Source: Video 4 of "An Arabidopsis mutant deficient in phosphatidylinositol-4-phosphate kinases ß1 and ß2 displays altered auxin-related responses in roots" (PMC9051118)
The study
The authors compare roots of wild-type Arabidopsis thaliana seedlings with those of the pi4kβ1β2 double mutant, which lacks two lipid kinases that make phosphatidylinositol-4-phosphate. They examine root growth, auxin responses, gene expression, membrane trafficking and actin.

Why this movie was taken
It follows PIN2, an auxin efflux carrier of the plasma membrane, in living root epidermis cells of the pi4kβ1β2 mutant; Supplementary Video 3 is the wild-type counterpart. Seedlings (7 days old according to the methods) express PIN2::PIN2-GFP, shown in greyscale, so bright signal is PIN2-GFP at the plasma membrane or in intracellular vesicles. Single panel, confocal, 40x water objective, ten consecutive frames. The methods place it in the transition zone, the results text in the meristematic zone. The printed clock runs from 05:47:17.6 to 05:49:24.6; read as h:min:s, this is about 127 s, or about 14 s per frame. Field about 35 µm wide; printed scale bar 5 µm.

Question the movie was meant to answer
Where is PIN2-GFP in the mutant cells, and how, if at all, does the intracellular signal move over time?

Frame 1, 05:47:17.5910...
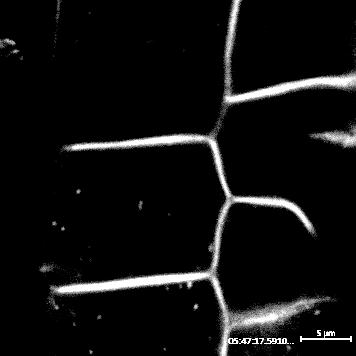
The system is an auxin-transporting epidermis. PIN2 exports auxin from root cells, and its uneven placement around each cell gives that flow direction; in wild-type epidermis it is known to concentrate at the shootward end. That polarity is maintained dynamically: PIN2 is internalised largely by clathrin-mediated endocytosis, passes through the trans-Golgi network/early endosome, and is recycled to the membrane or sent to the vacuole for degradation. PI4Kβ1 and β2 make PI4P at the trans-Golgi network, where it helps recruit sorting and secretory machinery, so the double mutant tests whether PIN2 delivery, retention or vesicle movement depends on that pool.

At this moment the mutant cells still hold most of their detectable PIN2-GFP at the plasma membrane. It is strongest along what are probably the transverse end walls, staggered between neighbouring files, and weaker along the lateral walls, so polar enrichment persists. Two facing membranes merge at each wall, so the frame cannot show which cell owns the signal. Inside, PIN2 occupies only sparse puncta, some clustered just beneath an end wall, plus one short elongated body. These are probably endosomal or trans-Golgi compartments, but dim vesicles may be lost in the dark background. Whether any of them move, a single frame cannot say.

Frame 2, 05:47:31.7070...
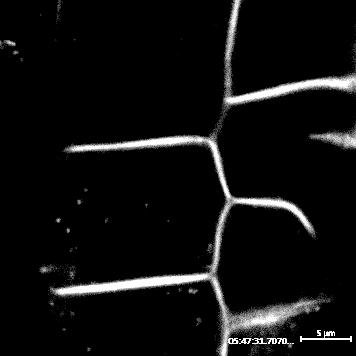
The mutant cells' intracellular PIN2 pool is mobile, while the plasma-membrane pool changes little. Over 14 s membrane signal falls by only a few percent and the end walls stay brighter than the lateral walls, as expected if exchange with endosomes involves only a small fraction of PIN2 at any moment.

In the central cell, most puncta have changed position and new ones have appeared. The elongated compartment is gone, with only a small punctum near its former site; it may have moved, rotated, divided or left the focal plane. Nearest matches moved roughly 0.5–1 µm, but identities are uncertain at this interval. In the cell below, the brightest deep compartment, if correctly matched, ran about 1.2 µm away from the end wall, averaging 0.09 µm/s, and dimmed as if dipping out of focus. The cluster beneath that wall also sits slightly farther from it, which does not demonstrate endocytosis. The patch beside the lateral wall has barely moved, so mobility is uneven.

Actomyosin transport or cytoplasmic flow could produce this, and confined diffusion the smaller shifts. Losing both kinases therefore does not immobilise these compartments, though any slowing requires the wild-type comparison.

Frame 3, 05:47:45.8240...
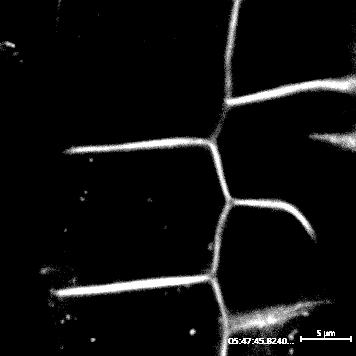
The mutant cells' PIN2 compartments keep moving individually rather than as one drifting mass, and the membrane pool stays polar although its lateral part has begun to dim. The central cell's lower lateral wall has lost roughly a tenth to a fifth of its starting signal, the end walls about 5%; bleaching or focus drift could do this, so PIN2 removal is not shown.

In the central cell, two neighbouring puncta, if correctly matched, moved about 0.6–0.7 µm in roughly opposite directions, which argues against uniform flow or root drift alone. Elsewhere, one punctum stayed put while its neighbour closed to about 0.7 µm, perhaps an endosomal encounter, though nothing shows fusion. One punctum now lies about 1 µm beneath the upper end wall with no close predecessor; it could be a fast arrival, an entry into focus or recently internalised PIN2.

In the cell below, the cluster beneath the end wall has largely gone, leaving faint signal near the membrane, so sustained inward drift of that cluster is not supported. The deeper compartment, however, probably continued its run, moving another 1.1 µm, mostly away from the wall, and brightening as it refocused. A compartment about 10 µm away across the cell may have moved a similar distance toward the wall. The lateral-wall patch remains in place, possibly tethered.

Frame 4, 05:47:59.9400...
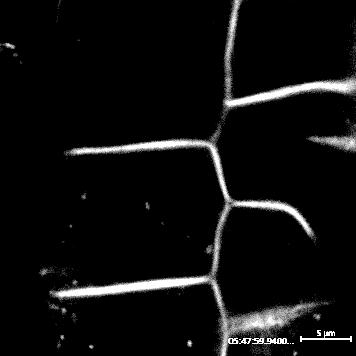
The mutant cells' PIN2 compartments keep moving independently beneath a polar membrane pool whose lateral signal continues to fade slowly while the end walls fade less. In the central cell, the two closely paired puncta have given way to one slightly diffuse spot between their former positions. Endosomes may have met or fused here, but overlap below the resolution limit, or one leaving focus, would look the same. Nearer the cell centre, one compartment has probably shifted about 0.5 µm and stretched, while the dimmer one beside it moved a similar distance the opposite way. The walls shifted only about 0.15 µm, so root drift cannot explain this.

In the cell below, the bright compartment, if correctly matched, extended its run by about 1 µm further from the end wall, averaging roughly 0.07 µm/s. That makes three successive steps in the same direction, which fits directed transport along actin or local streaming better than free diffusion. Another compartment nearly 10 µm away across the cell moved about half as far the same way. The punctum under the upper end wall is gone, so its origin and fate stay unresolved. The lateral-wall patch persists, perhaps slightly further inward, suggesting loose confinement rather than rigid tethering.

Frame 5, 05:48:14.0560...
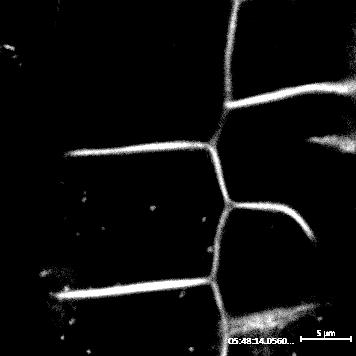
The mutant cells' PIN2 compartments show uneven mobility again while the membrane pool remains polar but keeps dimming, by about a third along the central cell's lower lateral wall and about a tenth at its end walls since the start. In the central cell, the diffuse spot now has a smaller companion about 0.65 µm away, weakening the idea of fusion: two endosomes may simply have overlapped, although separation of one compartment or a new arrival is possible. The stretched compartment has become rounder and moved about 0.5 µm toward the lateral wall. A new punctum lies near that wall, but its nearest dim predecessors were over 2 µm away, so fast transport and entry into focus are both plausible. The wall-associated patch remains in contact with the lateral membrane, as it has so far, consistent with loose confinement; delivery is not shown. A punctum that lay just above the far part of the lower end wall now touches it, and a second small bulge has appeared along the same wall.

In the cell below, the bright compartment, if correctly matched, continued away from the end wall by only about 0.4 µm, beyond the small root drift, so its earlier run has slowed. Another punctum has brightened beneath the end wall where signal was already faint, perhaps by entering focus or gaining PIN2.

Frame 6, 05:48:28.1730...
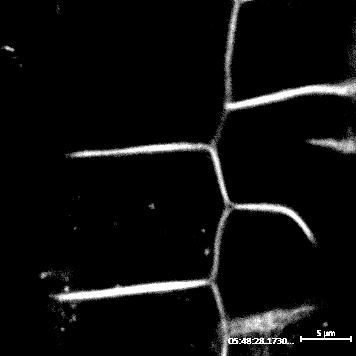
The mutant cells' PIN2 compartments still mix movement with near-standstill, and the membrane pool keeps its end-wall enrichment as the lateral signal fades further. In the central cell, the punctum that appeared near the lateral wall, if correctly matched, travelled about 1 µm parallel to that wall, averaging 0.07 µm/s, which fits a short run along cortical actin or local streaming. Just ahead of it, the wall-associated patch has separated from the membrane by roughly 0.4 µm. Its signal had adjoined the membrane for nearly a minute, yet it leaves as a discrete body, so that long contact did not end in visible merger. The rounder compartment in the cell interior barely moved, while the diffuse spot and its companion have almost faded, so whether they divided cannot be settled.

In the cell below, the compartment followed away from the end wall has nearly vanished, as has the punctum beneath that wall, probably by leaving focus. Elsewhere in this cell, another punctum that had stood still over the previous interval probably moved about 0.9 µm toward the wall, opposite to the earlier run and to root drift, so transport there has no single direction.

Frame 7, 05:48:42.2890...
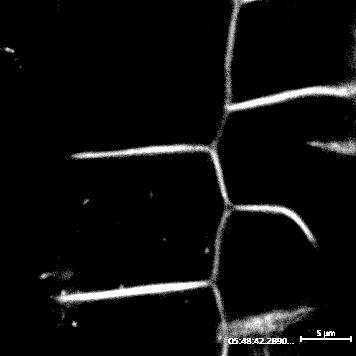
The mutant cells' PIN2 compartments still switch between runs and near-standstill, with the membrane pool still strongest on the end walls although the central cell's lower lateral wall is down to roughly half its starting brightness. In the central cell, the interior compartment that had barely moved before has, if correctly matched, travelled about 1.25 µm toward the upper end wall, averaging 0.09 µm/s against the slight root drift. It also dimmed, so it may be leaving focus. Stop-and-go motion like this fits intermittent engagement with actin, though local streaming is possible.

The compartment that ran along the lateral wall has nearly vanished, leaving only a trace about 0.5 µm from where it was, probably because it left focus. A new interior punctum lies nearly 4 µm away, too far to match confidently. The wall-associated patch stays about 0.4 µm from the membrane without brightening, so nothing suggests the runner joined it.

At the lower end wall, both puncta stay in contact with the membrane, one having shifted about 0.3 µm along it. These could be endosomes beside the membrane; neither delivery nor internalisation is shown. In the cell below, the scattered cluster has reduced to one bright spot, by regrouping or loss from focus.

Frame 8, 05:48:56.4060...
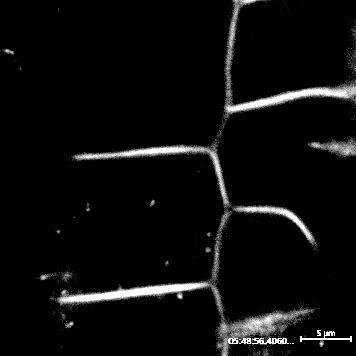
The mutant cells' PIN2 compartments can reverse as well as pause, beneath a membrane pool that stays polar while it dims. In the central cell, the interior compartment that ran toward the upper end wall and dimmed has, if correctly matched, come back about 0.7 µm beyond root drift and brightened, so it probably dipped out of focus rather than losing PIN2. The small interior punctum may have run about 2.2 µm toward the lower end wall, averaging 0.16 µm/s; that would be the fastest step so far, suggesting actin-based transport or streaming, but replacement by another endosome is possible.

The wall-associated patch barely moved, although a second punctum now lies about 1.5 µm along the same membrane. It sits within about 0.5 µm of the faint trace left by the earlier lateral-wall runner, so it may be that compartment back in focus. The puncta touching the lower end wall also persist, so neither visibly merges.

In the cell below, a bright compartment now abuts that wall. A faint punctum about 0.9 µm away could be its predecessor, moving wallward into focus; delivery is not shown.

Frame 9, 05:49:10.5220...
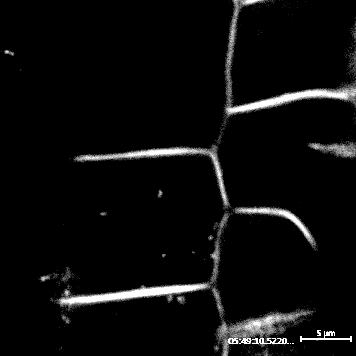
The mutant cells' PIN2 compartments keep changing direction, and one has regained contact with the plasma membrane, whose pool stays polar but is dimming. In the central cell, the wall-associated patch, if correctly matched, moved about 0.7–0.8 µm and abuts the lateral membrane again, after three frames apart from it. It still forms a distinct bulge, so this is renewed contact rather than shown fusion. Its neighbour along the wall moved little. On the lower end wall, the small bulge has gone from its former place and a similar one lies about 2.2 µm along the wall, nearer the lateral wall; one endosome may have moved along the membrane, or a second replaced it.

The bright interior compartment probably turned back toward the upper end wall, covering about 1.3 µm beyond root drift. A second one farther inside may have travelled 1.5 µm toward the lateral wall. The suspected fast runner near the lower end wall now appears to have moved back by nearly 1 µm. Such different paths argue against bulk flow; actin-based transport or local streaming could produce them.

In the cell below, the compartment beneath the end wall dimmed and sits slightly farther from it, now with a companion. That could be separation, arrival or focus change; neither delivery nor endocytosis is established.

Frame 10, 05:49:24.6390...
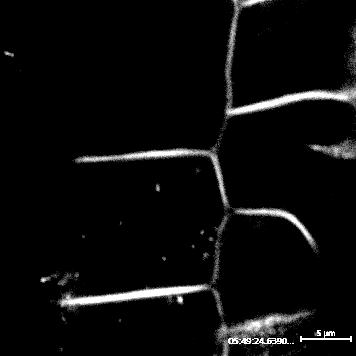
The mutant cells' PIN2 compartments keep shuttling beneath a membrane pool that is still polar but dimmer, with the central cell's lower lateral wall now at about a third to two-fifths of its starting signal and its end walls at 70–85%. In the central cell, the patch touching the lateral membrane has, if correctly matched, pulled about 0.8 µm inward and is separate again. Its second contact, like its first, ended without visible merger, and the movement is now wide enough to suggest repeated excursions rather than tight confinement. Its neighbour moved only with the root, but another punctum appeared about 1 µm away, arriving from the membrane, the cytoplasm or out of focus.

The bright interior compartment continued about 0.7 µm toward the upper end wall, while the one farther inside vanished, leaving two dim puncta 2–3 µm away that cannot be matched. In the cell below, the compartment beneath the end wall brightened and became compact in place, probably by refocusing.

Over 127 s, this mutant thus retains end-wall-enriched PIN2 and mobile, stop-and-go compartments. The dimming may be bleaching or focus drift and cannot be read as PIN2 leaving the membrane. Whether trafficking is slower or sparser than normal requires a wild-type comparison.

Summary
PIN2 exports auxin from root epidermis cells, and its uneven placement around the membrane gives that flow direction. In other work, PIN2 sorting depends on the trans-Golgi network, where PI4Kβ1/β2 make part of the PI4P (PMC8277843). Through the movie (05:47:17–05:49:24), the mutant cells keep PIN2-GFP mainly at the plasma membrane, strongest on probable end walls. All membrane signal dims gradually: by the end the central cell's lower lateral wall shows about a third to two-fifths of its starting signal and its end walls 70–85%. Wild-type walls also dim in the counterpart movie, so bleaching or focus drift is likelier than a mutant-specific loss. Saturated end walls and a clipped black level distort the comparison between walls.

Sparse compartments, probably endosomal or trans-Golgi, move independently inside. In the cell below, one likely ran about 3 µm away from the end wall in three successive steps (05:47:17–05:47:59), then slowed. In the central cell, an interior compartment apparently ran toward the upper end wall by 05:48:42, came partway back by 05:48:56, then moved up again. A wall-associated patch adjoined the lateral membrane until 05:48:14, separated, touched it again at 05:49:10 and separated. Actin-based transport or local streaming could produce these paths. With actin and microtubules both depolymerised, PIN2 aggregates elsewhere showed only slow random movement, yet PIN2 polarity still formed (PMC6628292). No exocytosis, endocytosis or fusion was demonstrated.

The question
Partly answered. PIN2-GFP sits mostly at the plasma membrane in every frame, enriched on probable end walls, with a small intracellular pool in scattered puncta and near-wall clusters. That pool moves: between 05:47:17 and 05:47:45 most central-cell puncta change position, and likely matched compartments later run, pause and reverse (05:48:28–05:49:24). Apparent average speeds are up to about 0.09 µm/s, with one doubtful 0.16 µm/s step. The 14 s interval and single focal plane make matches uncertain and hide fast excursions. The wild-type movie also shows end-wall-dominated PIN2, with fewer bright puncta; one stays within about 0.5 µm for 85 s after allowing for that root's larger drift. One field of each, with unknown relative display scaling, cannot show whether mobility or vesicle number differs, nor which facing cell owns wall signal.

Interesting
1. Lateral PIN2-GFP fades beside the central cell, and four puncta lie within about 2.5 µm of that wall at 05:49:24 where one patch lay initially. PIN2 could be internalising, but every lateral wall fades, the far end of the upper end wall recedes from focus, and wild-type walls fade too, so bleaching and focus drift are the likelier causes. The dimming is clear, a link to the puncta is speculative. Test with z-stacks, a membrane reference marker and photoconvertible PIN2.

2. Some intracellular signal stays put: a body in the cell at the field's edge and a patch near the central cell's lower far corner shift only about 0.8 and 1.1 µm, not far from the 1.2 µm root drift, although the first shrinks to about a third of its area. These could be anchored compartments or obliquely cut membrane. I am fairly confident of the persistence, not of its identity. Test with trans-Golgi and late-endosome markers, z-stacks and actin disruption.

3. One short lateral segment, just above the central cell's upper corner, stays much dimmer than adjoining segments, starting at about a quarter to a third of their brightness. Lateral PIN2 may vary by neighbour contact, or this wall may be tilted. The dimness is clear, its cause is not. Test with 3D ratio imaging against a uniform membrane marker in both genotypes.

